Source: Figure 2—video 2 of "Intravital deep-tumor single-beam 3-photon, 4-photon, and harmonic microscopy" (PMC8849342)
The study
The authors use high-energy, low-repetition-rate (1 MHz) infrared laser pulses to image deep inside tumours and bone, and test which pulse energies living cells tolerate.

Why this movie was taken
It is an in vivo dose-escalation test at 1650 nm. An intradermal tumour (B16F10 mouse melanoma with the calcium sensor GCaMP6s, inferred from the methods), day 6 of growth, is filmed through a dorsal skinfold window in an anaesthetised mouse, about 50 µm deep. GCaMP (brighter when calcium rises; shown in a dark purple to yellow-white scale) is read continuously with a separate 910 nm laser. The same plane is also scanned at 1650 nm. Eight panels; the label "OPA" gives the 1650 nm pulse energy at the sample surface, reading 0 nJ at first; exposure starts at about frame 50. Final visible labels run from 5.7 to 15 nJ; three panels end early ("no images recorded"). Baseline brightness differs between panels with position and excitation conditions. "#" is frame number (to 300, about 1.5 s per frame; playback may skip frames). White arrowheads are author annotations. Scale bar 50 µm.

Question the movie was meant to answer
Does the calcium signal or appearance of the tumour tissue change during 1650 nm scanning, and does this depend on pulse energy?

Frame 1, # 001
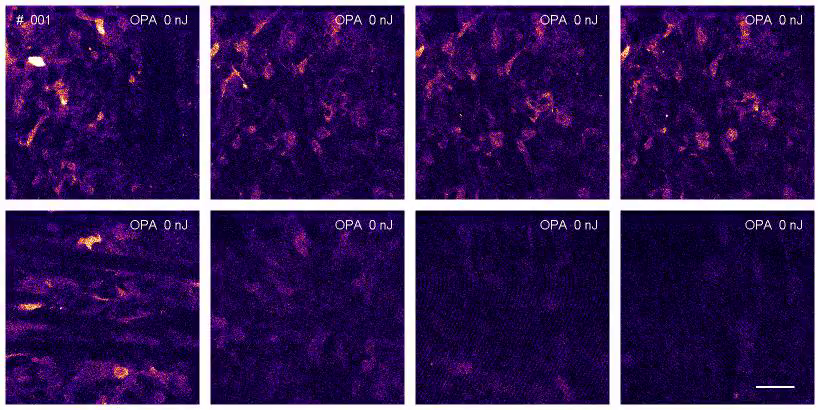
Melanoma cells growing in the skin of a living mouse are at their pre-exposure baseline here. Each tumour cell carries GCaMP6s, a calmodulin-based sensor that brightens when cytosolic calcium binds it. Cells normally hold that calcium near 100 nM, about ten-thousandfold below the fluid outside, by pumping it out across the plasma membrane and into the ER. Opened channels, emptied stores or a torn membrane would therefore raise the signal quickly, which makes calcium a sensitive early readout of stress. The 1650 nm pulses could cause such stress by heating water or, at high peak intensity, by ionising molecules within the focus.

With the pulses at 0 nJ, most cells are dim, consistent with low resting calcium, while a scattered minority shine, including one saturated compact cell in the first field and a branched one in the fifth. These may be spontaneously active, already stressed, or simply richer in sensor; one frame cannot tell. Cell shapes range from rounded to spindle-like, and in the fifth field the cells lie in parallel between dark bands, probably guided by fibres or other unlabelled tissue. The second to fourth fields show the same cells in the same places, so they are probably one site filmed in turn, and its 0 nJ start need not be free of earlier exposure. The faint last fields start from a different baseline, so each must be judged against itself.

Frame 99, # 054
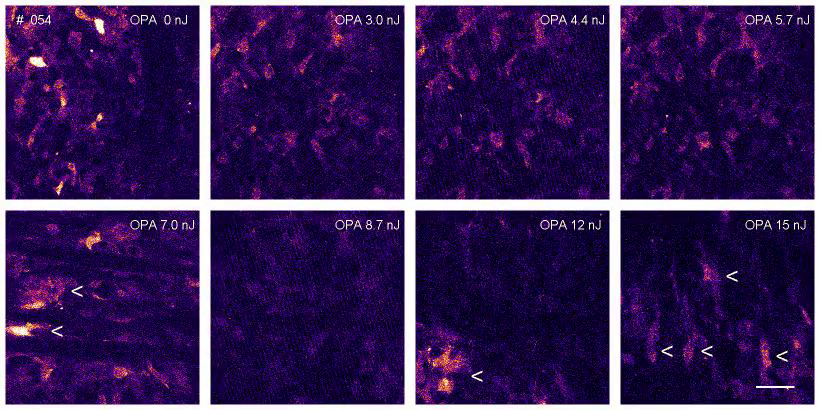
Several melanoma cells raise their cytosolic calcium within seconds of the higher-energy scanning. At 7.0 nJ, one cell begins to brighten at #051 and nearly saturates by #053, while its neighbour brightens diffusely. At 12 nJ, a few bright threads at #052 become a compact cluster by #053, a single frame later. At 15 nJ, one spindle-shaped cell lights first at #051, others follow at scattered sites by #054, and the tissue between them brightens too.

Such speed fits calcium entering through opened or damaged membrane, or leaving the ER, rather than new sensor synthesis. In cultured cells, femtosecond pulses can trigger calcium oscillations that then appear in neighbours [PMC2324058]. The 12 nJ cluster may reflect local injury, perhaps passed on by released ATP; the 15 nJ response suggests a more widespread trigger, such as heating. A slight focal shift could contribute to newly visible cells.

Before exposure single cells also brightened, one in the later 8.7 nJ field for some 15 s and one at 7.0 nJ, both marked by the authors, so some activity is spontaneous. Scanning began earlier at 3.0 and 5.7 nJ, by #041, and there the tissue dimmed slightly rather than surging; 4.4 and 8.7 nJ show no comparable surge either. Energy alone does not predict the response; local tissue probably matters.

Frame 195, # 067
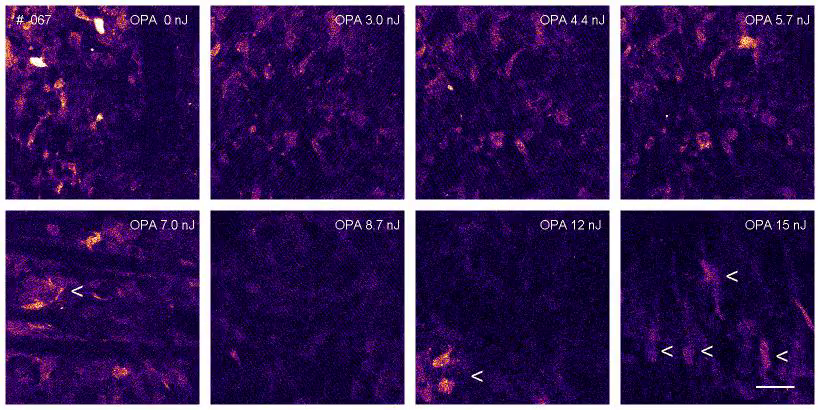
Many of the responding melanoma cells bring their calcium back down over about 20 s, although the 1650 nm scanning continues. At 7.0 nJ, the nearly saturated cell holds its peak for about 7 s, then falls steeply between #057 and #064, while its neighbour dims to a brighter edge around a weaker interior. Such a decline fits pumps and exchangers clearing calcium across a largely intact membrane, with GCaMP6s itself releasing calcium over seconds. Sensor leaking from a ruptured cell would also dim it, so recovery is not proven.

At 12 nJ, the diffuse signal around the cluster recedes but two compact cells stay bright, having lost only a quarter to a third of their rise, perhaps because calcium entry there still nearly matches removal. A cell some 150 µm away flashes from about #055 to #062, then fades. A relayed signal could explain the delay, but nothing visibly brightens in between, so coincidence is as likely. At 15 nJ, two spindle-shaped cells dim while two others hold.

Single cells also brighten at 3.0, 4.4, 5.7 and 8.7 nJ, the upper 5.7 nJ cell persisting. With some cells continuously bright at 0 nJ, neither isolated flashes nor sustained signal alone proves laser damage.

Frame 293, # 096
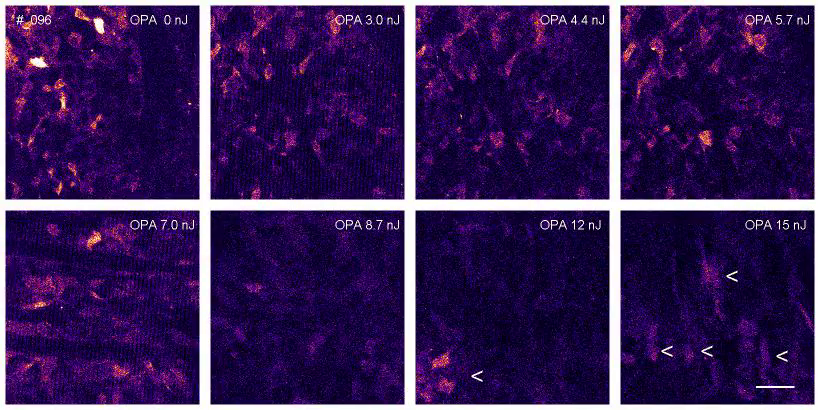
The melanoma cells that responded at 7.0 and 12 nJ settle further toward resting calcium over about 44 s, more slowly than their initial rise. At 7.0 nJ, the saturated cell is back near its starting level and its neighbour dims to a weak patch with a thinner edge. A spindle-shaped cell beside it, bright since before exposure, has now dropped below its own baseline, which clearance of a laser-evoked rise cannot explain; bleaching, sensor loss or a calmer cell could. At 15 nJ, the rightmost marked cell halves, while the upper and leftmost ones barely change. Retained cell-shaped signal favours intact cells over wholesale sensor loss.

At 12 nJ, the lower compact cell falls to about half of its rise by #076 and then levels off, while the upper one declines slowly. Sustained entry or failing pumps would explain the lower cell's plateau, and local injury remains plausible.

At 5.7 nJ, the whole field jumps sideways by about 5 µm between #086 and #091 and different outlines come into focus. The persistent upper cell dims and elongated cells appear in that one step, so tissue movement, not calcium, is the simplest cause. The central cell was already climbing slowly before the jump, so its rise is more likely real. No field-wide surge follows, and individual cells still fluctuate at 0 nJ.

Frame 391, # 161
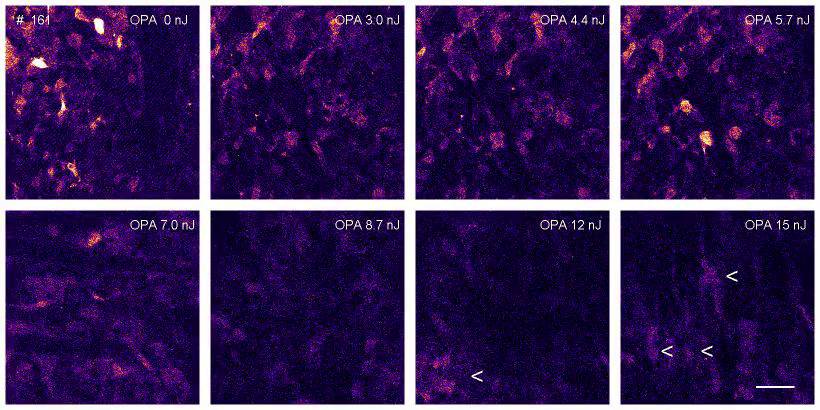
Two melanoma cells at 5.7 nJ now hold raised calcium, while the cells that responded at higher energies keep falling. The central 5.7 nJ cell climbs gradually until about #131, whereas its neighbour turns on abruptly between #131 and #136, more than two minutes into exposure, and remains bright. With the imaged plane steady over this time, both changes are better explained by calcium than by movement. A third cell beside them brightens modestly. Such late, lasting signals could mean that calcium entry is outpacing removal as stress accumulates, perhaps helped by earlier scans of this field at 3.0 and 4.4 nJ. The cells keep distinct outlines and the central one its process, so they show no obvious rupture. Spontaneous activity remains possible: the 0 nJ field also gains bright cells over this interval.

At 12 nJ, the lower compact cell holds its plateau until about #136 and then eases, while the upper one sinks steadily toward its surroundings. Calcium clearance or sensor loss would explain this equally well. At 7.0 nJ even cells bright before exposure are now well below that level, so bleaching, drift or sensor loss must be contributing. The 15 nJ cells decline slightly.

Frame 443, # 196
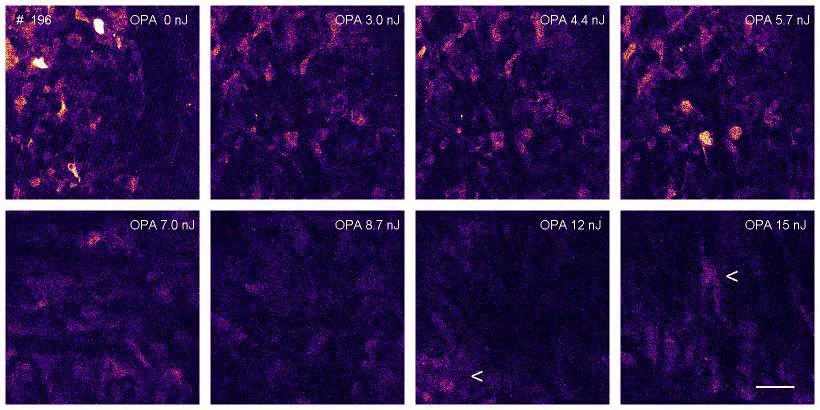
Three neighbouring melanoma cells at 5.7 nJ still carry raised calcium, but they are diverging. Over about 52 s, the third, rounded cell climbs gradually to rival its upper neighbour, which loses roughly a quarter of its signal, while the cell with the thin process stays brightest. A step-by-step rise confined to these cells suits a slow local shift between calcium entry and removal, rather than a sudden tear. Their closeness raises the possibility of a shared stimulus, such as released ATP, but no wave is seen passing between them. The kept outlines and process still argue against rupture.

The earlier responders have not all returned to rest. At 12 nJ the upper cell has almost merged with its surroundings, but the lower one levels off at about twice its starting brightness. At 15 nJ the rightmost cell is back at its starting level, while the upper and leftmost spindles, though faint, remain about twice as bright as before exposure. Another 15 nJ cell, unmarked, and a short bright bar within the lower group have instead been brightening slowly; calcium, new luminescent material or movement could cause this. At 7.0 nJ the tissue dims further, so cells at rest cannot be separated from cells that have lost sensor. No second broad surge appears at any energy despite continued scanning.

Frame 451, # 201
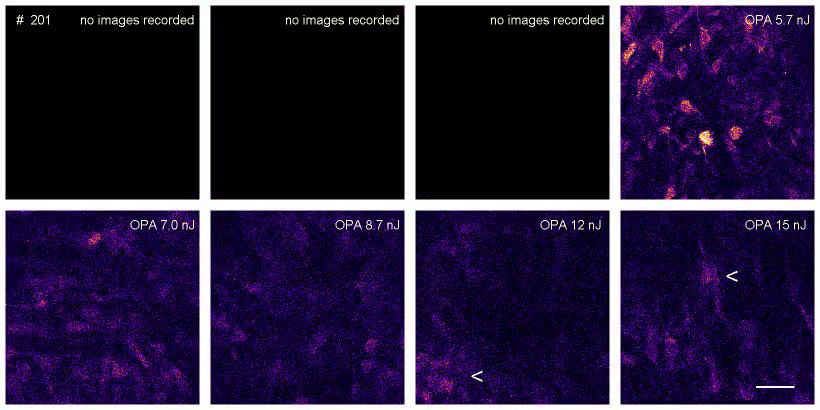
The melanoma cells still being filmed change little over these roughly 7 s. At 5.7 nJ, the central cell with the thin process remains brightest and the rounded neighbour stays raised, so entry and removal are probably near balance there. The upper neighbour instead continues the decline already under way, so its calcium load is easing. The earlier responders at 7.0, 12 and 15 nJ remain faint, the lower 12 nJ cell being the clearest, and 8.7 nJ still shows no surge.

The 0, 3.0 and 4.4 nJ recordings end here; their darkness says nothing about the cells. Their last images are informative: two unexposed cells were still saturated, so sustained high calcium can occur without 1650 nm light. The 3.0 and 4.4 nJ fields match the early 5.7 nJ field cell for cell, and there the central cell was only moderately bright. Its calcium therefore rose during the later run, by accumulated dose or spontaneous drift. From now on, no concurrent unexposed control can separate these.

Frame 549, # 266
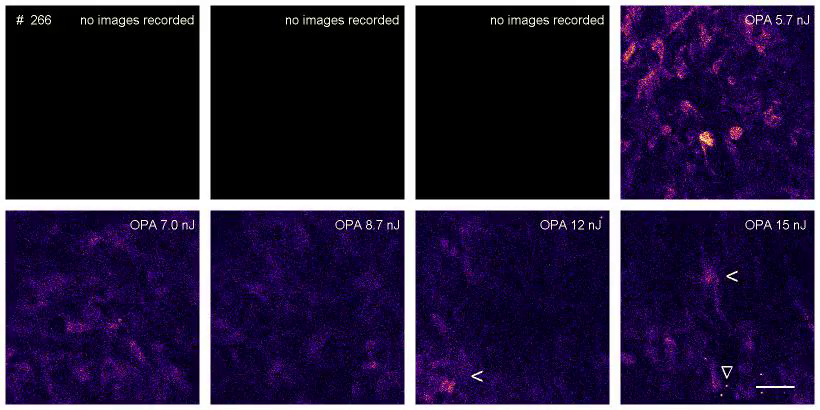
The 15 nJ tissue now shows a new kind of change: pinpoint spots emerge near the lower spindle-shaped melanoma cell. Two are faint by about #216–231, roughly four minutes into exposure; one saturates at #251, where the authors mark it with the symbol they use for burning in their companion 1300 nm movie, and four are intense by #266, spread over about 50 µm. They are far smaller than a cell and fill no cell outline, so ordinary cytosolic calcium is a poor explanation. Tiny sites of photodamage are more likely: in brain tissue, repeated scanning damages cumulatively and leaves stable fluorescent compounds [PMC4208781]. A strong absorber such as melanin may help. The short bar in the lower group has also strengthened, but surrounding cells show no calcium surge, so any injury seems local.

At 12 nJ, the lower cell of the earlier cluster brightens by #216 and holds, and the upper one lights up briefly around #251. Both sites therefore still contain responsive sensor, which makes complete rupture less likely.

At 5.7 nJ, the upper neighbour keeps fading, losing about a third of its remaining signal after #241, while the central and rounded cells stay raised, with the central one a little dimmer. Such separate timing suggests each cell balances calcium individually.

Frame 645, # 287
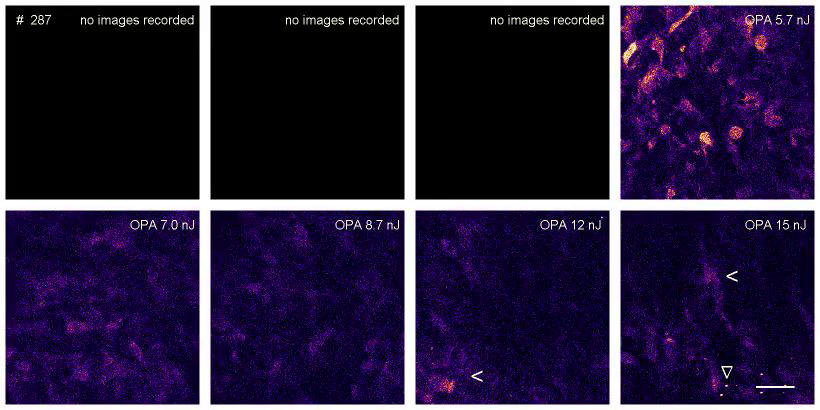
Many melanoma cells in the 5.7 nJ tissue brighten together for a few seconds. From about #282 to #287, roughly 8 s, elongated cells along the upper edge strengthen, a long strand beside them brightens, and an irregular cell emerges near the right-hand group, while the tissue between cells also brightens. The central cell keeps its brightness and its thin process, and the tissue does not slide sideways, unlike the jump at #086–091. A small movement in depth, perhaps from a breath or a change in posture, could lift so many structures at once, including the background. A brief calcium rise shared by the upper cells would look similar. One movie of one plane cannot separate these, and since no wave crosses the field and the timing matches no change in the laser, this cannot be counted as a clear laser response. A rounded cell near the upper right edge gains most steadily, roughly doubling.

At 15 nJ, the pinpoint spots hold their places near the lower cell, favouring fixed local damage over drifting debris. The upper marked cell stays faint. The lower 12 nJ cell keeps slowly brightening, so calcium control there may still be impaired. Tissue at 7.0 and 8.7 nJ shows no renewed calcium surge.

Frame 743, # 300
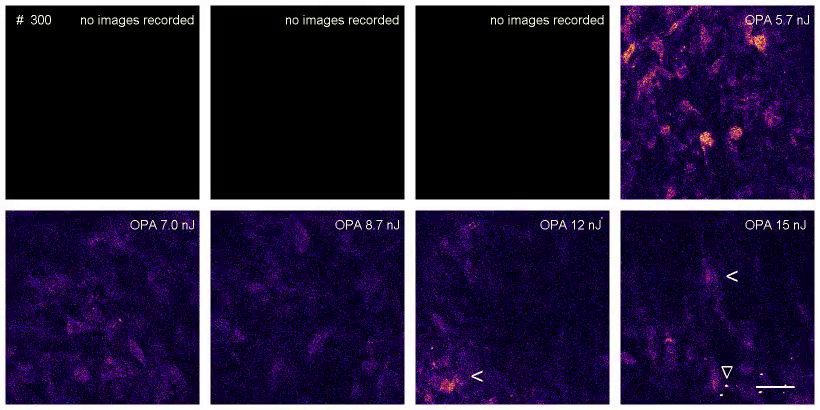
The melanoma cells at 5.7 nJ keep their calcium signal through a brief blackout that is optical, not biological. With the 910 nm readout laser off ("Ti:Sa off", #290–298), every cell vanishes together, then the central and rounded cells return nearly as bright. So 1650 nm light alone gives almost no signal here, and the brightness before and after reports GCaMP excited at 910 nm. The 15 nJ spots were not tested this way.

The upper-edge cells, the strand and the irregular cell had already begun to fall by #289 and are back near their earlier level afterwards. The rounded cell near the upper right edge does the opposite: it comes out of the blackout more than twice as bright as at #276 and is now one of the brightest in the field. Because its surroundings have not moved or brightened with it, this is most simply a real calcium rise in one cell.

At 12 nJ, the lower cell keeps its raised signal and a single tiny spot stays very bright from #292 to #299, then dims. At 15 nJ the pinpoint spots stay fixed and two fainter ones intensify, consistent with local damage. Tissue at 7.0 and 8.7 nJ remains quiet. Overall, early calcium surges appeared at 7.0, 12 and 15 nJ but not 8.7 nJ, and lasting pinpoint changes clearly only at 15 nJ, suggesting that risk rises with energy but also depends on local tissue.

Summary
The melanoma cells keep cytosolic calcium low by pumping it out of the cell and into stores, so GCaMP6s brightens when entry or release outpaces removal. Before exposure most cells were dim, but a few shone or flickered without 1650 nm light. Within about 6 s of exposure (by #054), cells at 7.0, 12 and 15 nJ brightened. Many faded over the next 20–70 s while scanning continued, consistent with calcium clearance, although sensor loss could contribute; at 7.0 nJ even cells bright beforehand sank below their starting level. At 12 nJ one cell of the cluster faded steadily, while the other levelled off at about twice its starting brightness and rose again from about #206. At 5.7 nJ, three neighbouring cells gained calcium over minutes; the central and rounded ones were still bright at #300, and a fourth, at the upper right edge, rose at #281–300. That field also jumped about 5 µm at #086–091, so abrupt changes there are movement. At 15 nJ, fixed pinpoint spots emerged faintly by #216–231 and saturated from #251, five minutes into exposure; they probably mark local photodamage. The 5.7 nJ blackout at #290–298 occurred with the readout laser off, so it was not a cell response.

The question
Partly. Calcium signal changed soon after exposure began at 7.0, 12 and 15 nJ (#051–067), and tissue appearance changed at 15 nJ, where persistent pinpoint spots arose (#216–300); 12 nJ showed only one brief spot (#292–299). Tissue at 3.0 and 4.4 nJ showed no surge, and 5.7 nJ showed only changes in individual cells. Higher energy therefore seems riskier, but the dependence is not orderly, because 8.7 nJ stayed quiet apart from single cells. No sharp threshold can be drawn: fields differ in cells and baseline, the 3.0, 4.4 and 5.7 nJ runs show the same cells and were probably made in turn, one field moved, the unexposed field also gained bright cells, and the 0 nJ control ended after #196. Calcium changes alone do not show whether cells were injured or died.

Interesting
1. Unexposed melanoma cells held very high calcium for minutes (0 nJ, #001–196). They could be dying, signalling or rich in sensor. The persistence is clear; its cause is not. A calcium-insensitive reference protein, a death dye and longer filming would separate these.

2. Three neighbouring cells at 5.7 nJ gained calcium at different times, without a visible wave: one gradually (#067–131), one in a single step (#131–136), one slowly (#126–196). Each may have its own balance of entry and removal, or they may share a local signal such as ATP. Confidence in the asynchrony is moderate to high, and in a laser cause low, since the 0 nJ field drifted upward too. Fresh fields with matched unexposed controls, 3D imaging and P2 receptor blockers would test this.

3. One 12 nJ cell never returned to its starting level, then brightened again (#206–300), while its upper neighbour faded and lit up once, around #251. Partly injured cells might be losing calcium control a second time, or luminescent damage products or a change of focus may contribute. Confidence is low. Volumetric tracking with a reference protein, a membrane-integrity dye and next-day re-imaging would distinguish them.

